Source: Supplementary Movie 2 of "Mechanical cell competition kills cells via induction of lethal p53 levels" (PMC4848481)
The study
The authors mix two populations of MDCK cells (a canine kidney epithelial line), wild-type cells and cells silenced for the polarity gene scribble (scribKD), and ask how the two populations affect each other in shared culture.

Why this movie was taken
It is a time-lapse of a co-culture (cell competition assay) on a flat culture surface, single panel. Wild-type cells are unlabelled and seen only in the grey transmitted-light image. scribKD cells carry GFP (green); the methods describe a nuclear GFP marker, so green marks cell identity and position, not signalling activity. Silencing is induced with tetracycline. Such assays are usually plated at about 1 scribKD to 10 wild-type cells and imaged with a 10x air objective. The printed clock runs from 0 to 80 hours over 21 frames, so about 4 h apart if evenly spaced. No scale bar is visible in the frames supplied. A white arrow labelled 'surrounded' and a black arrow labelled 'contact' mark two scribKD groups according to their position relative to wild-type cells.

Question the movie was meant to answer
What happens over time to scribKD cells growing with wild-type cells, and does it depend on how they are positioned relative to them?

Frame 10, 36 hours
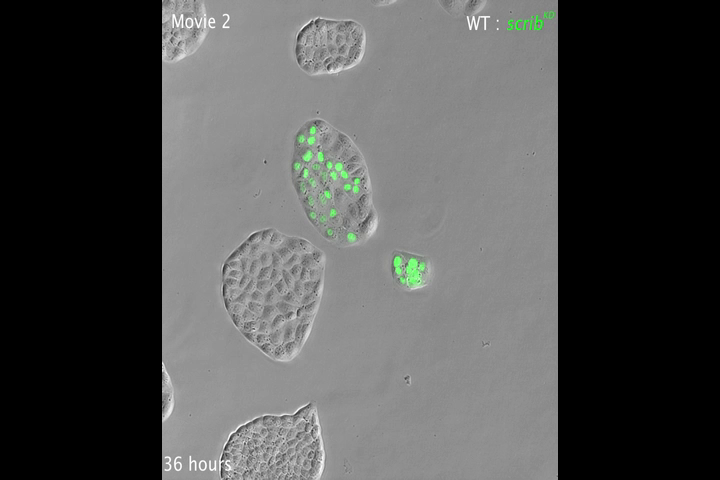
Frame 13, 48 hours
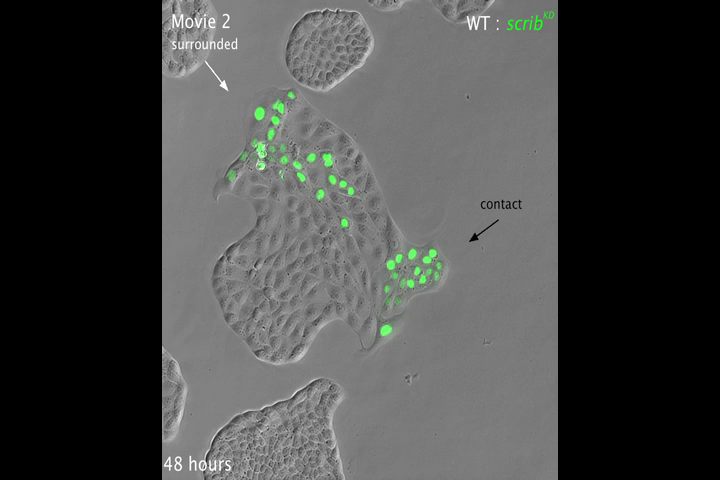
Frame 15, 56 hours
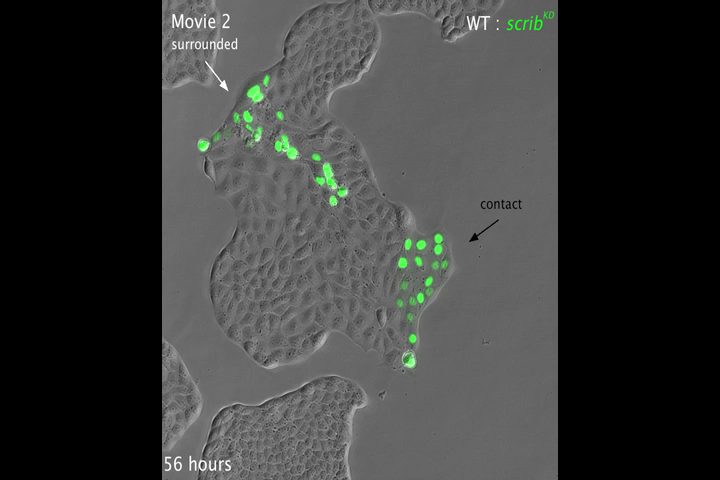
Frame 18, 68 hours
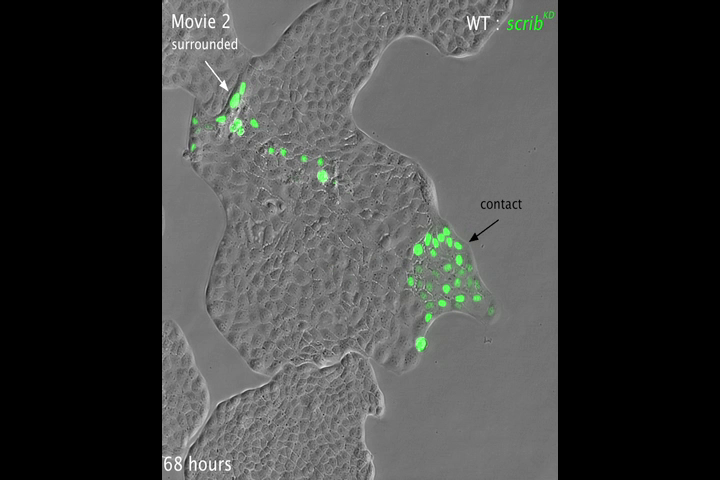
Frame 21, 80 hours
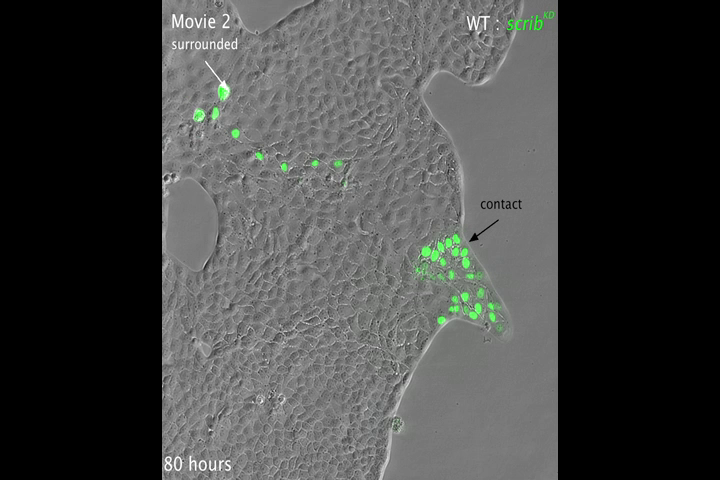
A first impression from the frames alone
The contact group grows in a step after being displaced and thinned out, suggesting synchronous or stretch-triggered division. Seen: the group goes from roughly 14-16 resolvable nuclei at 40-48 h to about 15-17 at 60 h. It then holds mid-twenties or more by 64 h and about 30 by 68 h, so most of the gain fits into one or two intervals. In the preceding intervals (48-60 h) the wild-type front shifts the group outward and its nuclei space out and elongate into a tail. Known from other work: stretching MDCK monolayers can trigger rapid division of cells paused in G2. Inference: wild-type migration may stretch and stimulate a one-sided scribKD group while compressing an enclosed one. Alternatively, a small clone may simply divide in phase; the count is about 8-9 at 24 h, 14-16 at 40-48 h and 28-30 at 64-68 h, which resembles successive doublings. In that case the plateau from 68 to 80 h may be interphase rather than density arrest. Overlapping or dim nuclei could exaggerate the step.

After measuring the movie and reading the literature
Small cell clone grows in daily steps
One small patch of scribble-silenced kidney cells gained cells in bursts about a day apart, and because at least one clear burst (8 to 14 cells) came before normal cells touched it, the later jump (about 16 to 27) is better explained by related cells dividing in time with one another than by stretching, though this rests on one patch and no division was followed directly.

The step is real, but its cause is not shown. No mitosis, lineage or local strain could be followed at 4 h sampling, and everything below concerns one clone.

The contact group holds 14 nuclei at 40 h, 15-16 from 44 to 56 h, 18 at 60 h, 25 at 64 h and 27 at 68 h, then levels off. The counts hold across 18 detector settings, and the bright nuclei alone go from 8 to 16 between 56 and 64 h.

Two parts of the first description need changing. The group does spread first: area per nucleus triples between 40 and 52 h. But its centre hardly moves before the step, and the tip of the 'tail' is a scribKD cell that left the upper clone at 36-40 h.

The main evidence on cause is timing. Two of the clone's three rises came before wild-type cells touched it at 44 h: a clear one from 8 to 14 nuclei at 36-40 h, and a softer one from about 4 to 6-8 between 8 and 28 h, where nuclei overlap. The late jump follows the clear one by about a cycle. Related cells dividing in phase is the simplest reading, at about 70%. A lineage model gives such a compact round often at 10% cycle variation, but seldom at 20% or more, and the variation was not measured.

Some results go against a general rule. The other scribKD group in this movie grows without clear steps, and none of four clones in Movies 4 and 5 shows one: 1 of 6 counted clones is stepwise. A shared cue such as a medium change is unlikely at 36-40 h, when the upper group rose only 27 to 29, but is not excluded at 60-64 h, when it rose 20 to 24.

Stretch by wild-type cells fits less well. In Movie 5 scribKD cells spread nearly five-fold with no wild-type cells present while nuclei rose 52 to 62. Against my reading, one Movie 4 clone rose 14 to 19 as it began to spread. Published strain of MDCK sheets promotes S/G2 but not mitosis alone (PMC5104517).

The paper shows this clone in Fig. 1d without counting it, plots contact-induced migration, and tests Piezo inhibition for elimination only. The nearest known result opened is synchronous early division in stromal colonies (PMC13473582). What is left is a modest new case. Ten-minute imaging of many isolated and contacted clones would settle it.

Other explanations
1) Wild-type push or stretch triggers the burst (about 8%). For: spreading triples area per nucleus at 40-52 h, before the step. Against: a comparable rise at 36-40 h precedes contact; spreading ends 8 h before the main interval; the outward shift comes mostly during and after it; scribKD cells spread nearly five-fold without wild-type cells in Movie 5 while nuclei rose 52 to 62; static strain alone did not raise MDCK mitoses in PMC5104517. Local strain against division was not tested.
2) Spreading itself, whatever its cause, permits or times division (about 10%). For: in Movie 4 a clone rose 14 to 19 while area per nucleus went 47 to 90 px2 at 3-6.5 h, though better separation of nuclei may add to this; in Movie 2 the outline grew 1849 to 2260 px as nuclei went 8 to 14. Against: a well-spread isolated Movie 4 clone stayed at 9-11 for 16.5 h; another rose slowly, 23 to 38, with no step.
3) Shared cue such as a medium change, done every 2-3 days (Methods) (about 7%). Against: at 36-40 h the upper group rose only 27 to 29 while this clone went 8 to 14. At 60-64 h it rose 20 to 24, which does not exclude a cue because death and overlap confound it. Medium-change times are not given in the passages read.
4) Chance clustering (about 3%); counting artefact (about 2%): counts hold across 18 settings and in bright nuclei alone.

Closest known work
Nearest opened: PMC13473582 (passages), lineage tracing of 32 single-cell-derived human bone marrow stromal colonies; early generations divide in synchrony, more than a non-interacting branching model allows. Same: stepwise growth of a small colony. Differs: cell type, no competitor. Left as new: only that one MDCK scribKD clone beside wild-type cells shows such steps.
PMC5104517 (passages opened): static strain of quiescent MDCK sheets increases S/G2 cells but not mitoses without Wnt/beta-catenin activation. Same: MDCK, strain. Differs: dense quiescent sheet, imposed strain.
PMC8137148 (passages opened): MDCK wild-type and Scrib competition, experiment and model; Scrib cells spread more in pure culture; wild-type division is raised near Scrib cells. Loser division after stretch is not described in the passages read.
PMC12571905 (abstract only): stretch promotes division through Piezo1. The original stretch-division paper was not available.

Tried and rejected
Dim nuclei as cause: bright-only counts also double, and 18 detector settings agree. Repeated frames or drift: none found. Arriving cells as cause: one immigrant lineage removed and the step stays. Shared cue: upper group counted; no matching rise at 36-40 h, undecided at 60-64 h. Spread-then-burst elsewhere: 4 clones in Movies 4 and 5, none clear; the touched Movie 4 clone leaves its box and merges after about 10 h, and the box clips the isolated clone. The Movie 5 rise from 28 to 38 nuclei at 9-10.5 h happens in a packed clone and may be nuclei becoming separable; it could also be a burst before spreading. Not counted: Movies 1, 6, 7 (viewed). Not possible: mitosis timing, local strain per cell, FUCCI.

